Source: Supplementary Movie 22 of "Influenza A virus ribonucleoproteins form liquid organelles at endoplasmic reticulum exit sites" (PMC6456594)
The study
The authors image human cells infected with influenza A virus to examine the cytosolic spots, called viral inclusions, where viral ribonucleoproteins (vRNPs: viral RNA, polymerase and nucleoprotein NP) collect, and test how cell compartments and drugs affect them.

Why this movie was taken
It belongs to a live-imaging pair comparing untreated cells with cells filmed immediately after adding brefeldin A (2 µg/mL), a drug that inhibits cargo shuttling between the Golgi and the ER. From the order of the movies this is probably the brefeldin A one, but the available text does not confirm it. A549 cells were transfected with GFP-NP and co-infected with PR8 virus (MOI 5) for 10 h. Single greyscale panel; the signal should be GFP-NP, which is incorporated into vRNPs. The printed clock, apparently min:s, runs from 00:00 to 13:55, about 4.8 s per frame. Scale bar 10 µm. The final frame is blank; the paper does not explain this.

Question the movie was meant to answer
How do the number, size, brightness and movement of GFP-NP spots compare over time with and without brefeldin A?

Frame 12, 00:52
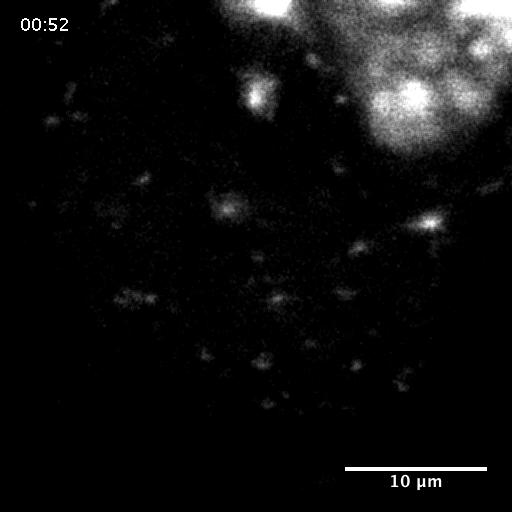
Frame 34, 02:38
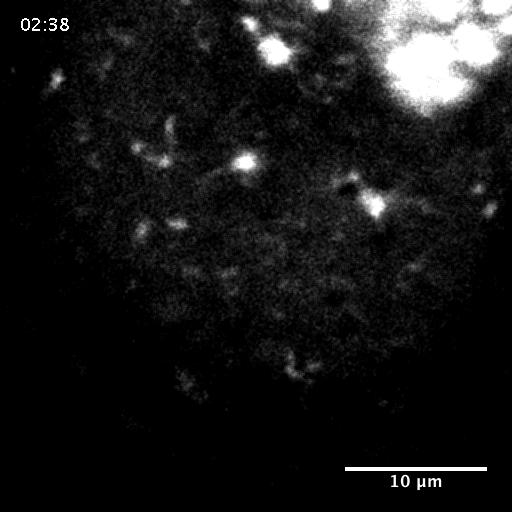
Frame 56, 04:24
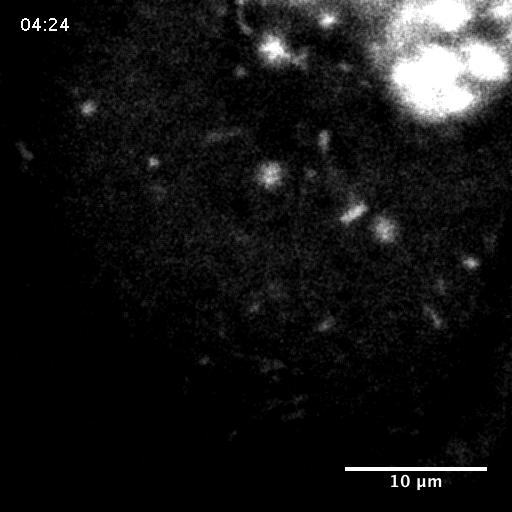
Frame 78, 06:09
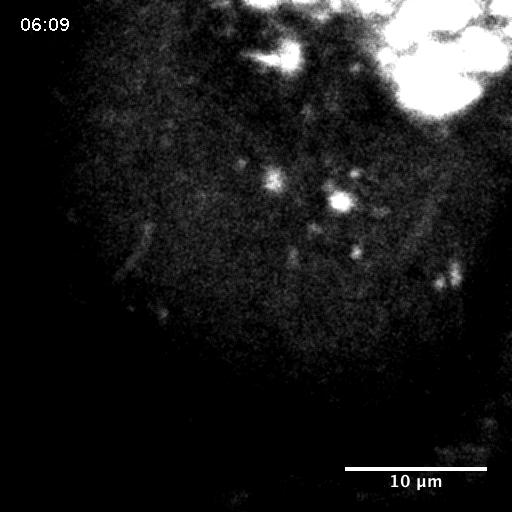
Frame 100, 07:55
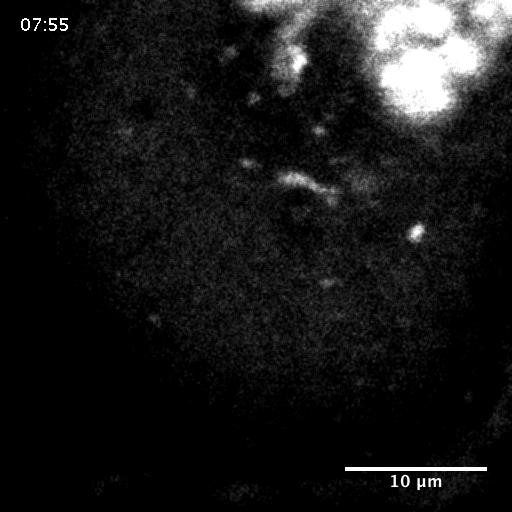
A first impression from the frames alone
A transient thread stage: NP spots appear as tails, forks and thin lines before most outer spots are lost. Seen: from 01:55 many outer NP bodies are elongated or forked, with an L-shaped body at 02:38-02:43, a thin oblique line beside the paired inclusions at 04:43, and long faint curved threads at 05:55-06:09. Such shapes are less common at 00:00 and largely absent from the outer cytosol after about 08:20. Known: brefeldin A makes endosomes and the trans-Golgi network tubulate within minutes, and filamentous vRNP signal has been reported with the drug (PMC3120830). Inference: vRNPs may spread along tubulating Rab11 or ER-linked membranes before release into the cytosol, so threading could be an intermediate on the way to dissolution. The notes mention single threads but not this possible sequence of spot, thread, diffuse pool.

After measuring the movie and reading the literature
Flu inclusions stretch briefly around brefeldin A addition
In one cell, influenza inclusions appear stretched into tails, forks and short lines more often in the minute after brefeldin A is added, but similar shapes occur in a cell with no drug listed, and none of the three stretched bodies followed clearly dissolved from its stretched state.

What cannot be tested comes first. There is one brefeldin A cell, no membrane marker, no matched vehicle addition, and no usable measure of the diffuse pool, because displayed background alternates between frames. The cause of any shape change is therefore untested.

The supplement puts the drug at 01:45, which the first reader did not have. Frames 1-22 are an untreated period of the same cell, and the 'thread stage' would start 10 seconds after the drug.

The shapes are real. An L-shaped body, an oblique line and a curved bar each persist for about 24 to 55 seconds. Inserted round spots are rarely scored as elongated (looser setting), and scan evidence argues against motion blur. At fixed contrast with background matched, elongated bodies rise from 1.3-1.6 per frame to 5.5 in frames 25-35, and their share from 6-10% to 20%. Two results speak against a true burst: total objects rise at the same moment, and the strictest noise-scaled threshold shows no rise in count (2.36 to 2.27 per frame). A focus or brightness change stays possible.

The proposed sequence is weaker. After the first minute the elongated share varies between 9 and 16% without trend while all outer objects fall from 27 to 9 per frame. Of three bodies followed, none clearly faded from a thread into cytosol: one became compact spots, one ended beside a larger inclusion, and one broke into spots beside a haze, which is ambiguous.

Controls are mixed. Elongated bodies are few in Movie 21 (4%) and Movie 10 (3-5%), which favours a drug or cell effect; Movie 10's long window could hide a brief burst. Movie 3, with no drug listed, has many, one labelled deformation/fission by the authors. The shape is thus not specific to the drug.

The paper reports dissolution after 5 minutes, prints elongated bodies unremarked in Fig. 6e, and tells reviewers that inclusions fuse and divide in this movie. The nearest paper, PMC3120830, notes a filamentous vRNP signal under brefeldin A in fixed cells. Tubular vRNP/Rab11a structures follow ATG9A loss (PMC10695400), and BIG2 loss tubulates Rab11 endosomes (PMC2845624). Only a one-cell time course is new.

Verdict: real stretched inclusions, probably more frequent just after addition in this cell; an ordered spot-thread-diffuse pathway is not supported. Two-colour Rab11 imaging with a vehicle addition would decide.

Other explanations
1) BFA-induced tubulation of Rab11 endosomes, TGN or ER-linked membrane carrying vRNPs, about 0.2. For: persistent lines; loss of BFA-sensitive BIG2 tubulates Rab11 endosomes (PMC2845624); filamentous vRNP signal with BFA (PMC3120830). Against: onset within 10 s is fast (established knowledge: minutes); share does not grow with time; no marker, so untested.
2) Focus, stage or display change makes more objects and shapes visible, about 0.2. For: total objects rise with the elongated ones (17 to 27 per frame); displayed background jumps at frame 25; no count rise at the strictest threshold (k=9). Against: rise survives background matching at three fixed contrasts. A z-shift cannot be excluded.
3) Motion blur, about 0.03. Against: shapes persist; single-pass scan evidence.
4) Threads as the step before release to the diffuse pool: a stronger form of rival 1, about 0.08 and included in it. Against: 0 of 3 followed bodies clearly faded from thread to diffuse signal, 1 of 3 ambiguous; share flat while all objects fall. Diffuse pool not measurable.

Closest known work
Nearest: PMC3120830 (opened). Fig. S2 legend reports a filamentous vRNP signal in BFA-treated infected MDCK cells. Same: drug, PR8 virus, filament shape. Differs: fixed cells, 3 h at 20 uM, no time course or fate; legend read, image not seen. Left as new: only a live time course in 1 cell, cause untested.
PMC10695400 (opened): ATG9A depletion turns rounded vRNP/Rab11a inclusions into a tubular network colocalising with tubulin. Same: tubular inclusions in infected A549, live imaging. Differs: ATG9A knock-down, not BFA.
PMC2845624 (opened): BIG2 depletion tubulates Rab11-positive endosomes; BFA tubulates TGN. Differs: HeLa, no virus.
PMC5680169 (opened): vRNP and Rab11 on tubulated ER in infected cells. Differs: no BFA in passages read.
PMC6946661, PMC13408501: listings only, not opened.

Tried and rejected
Noise-scaled threshold and loose half-height thresholds rejected: late frames without visible outer threads scored 16-20% elongated. Strict noise-scaled thresholds are not a fair before/after test because the threshold doubles after frame 24, but the k=9 result (no count rise) is reported against the burst. Fixed contrast with background matching was preferred; it was not run beyond frame 115 because the field changes there. Movie 3 at the strict setting finds only 7 objects per frame, some large and merged, so 25% is rough. Diffuse pool not measured: displayed background alternates (11, 4, 10, 3, 8, 2).

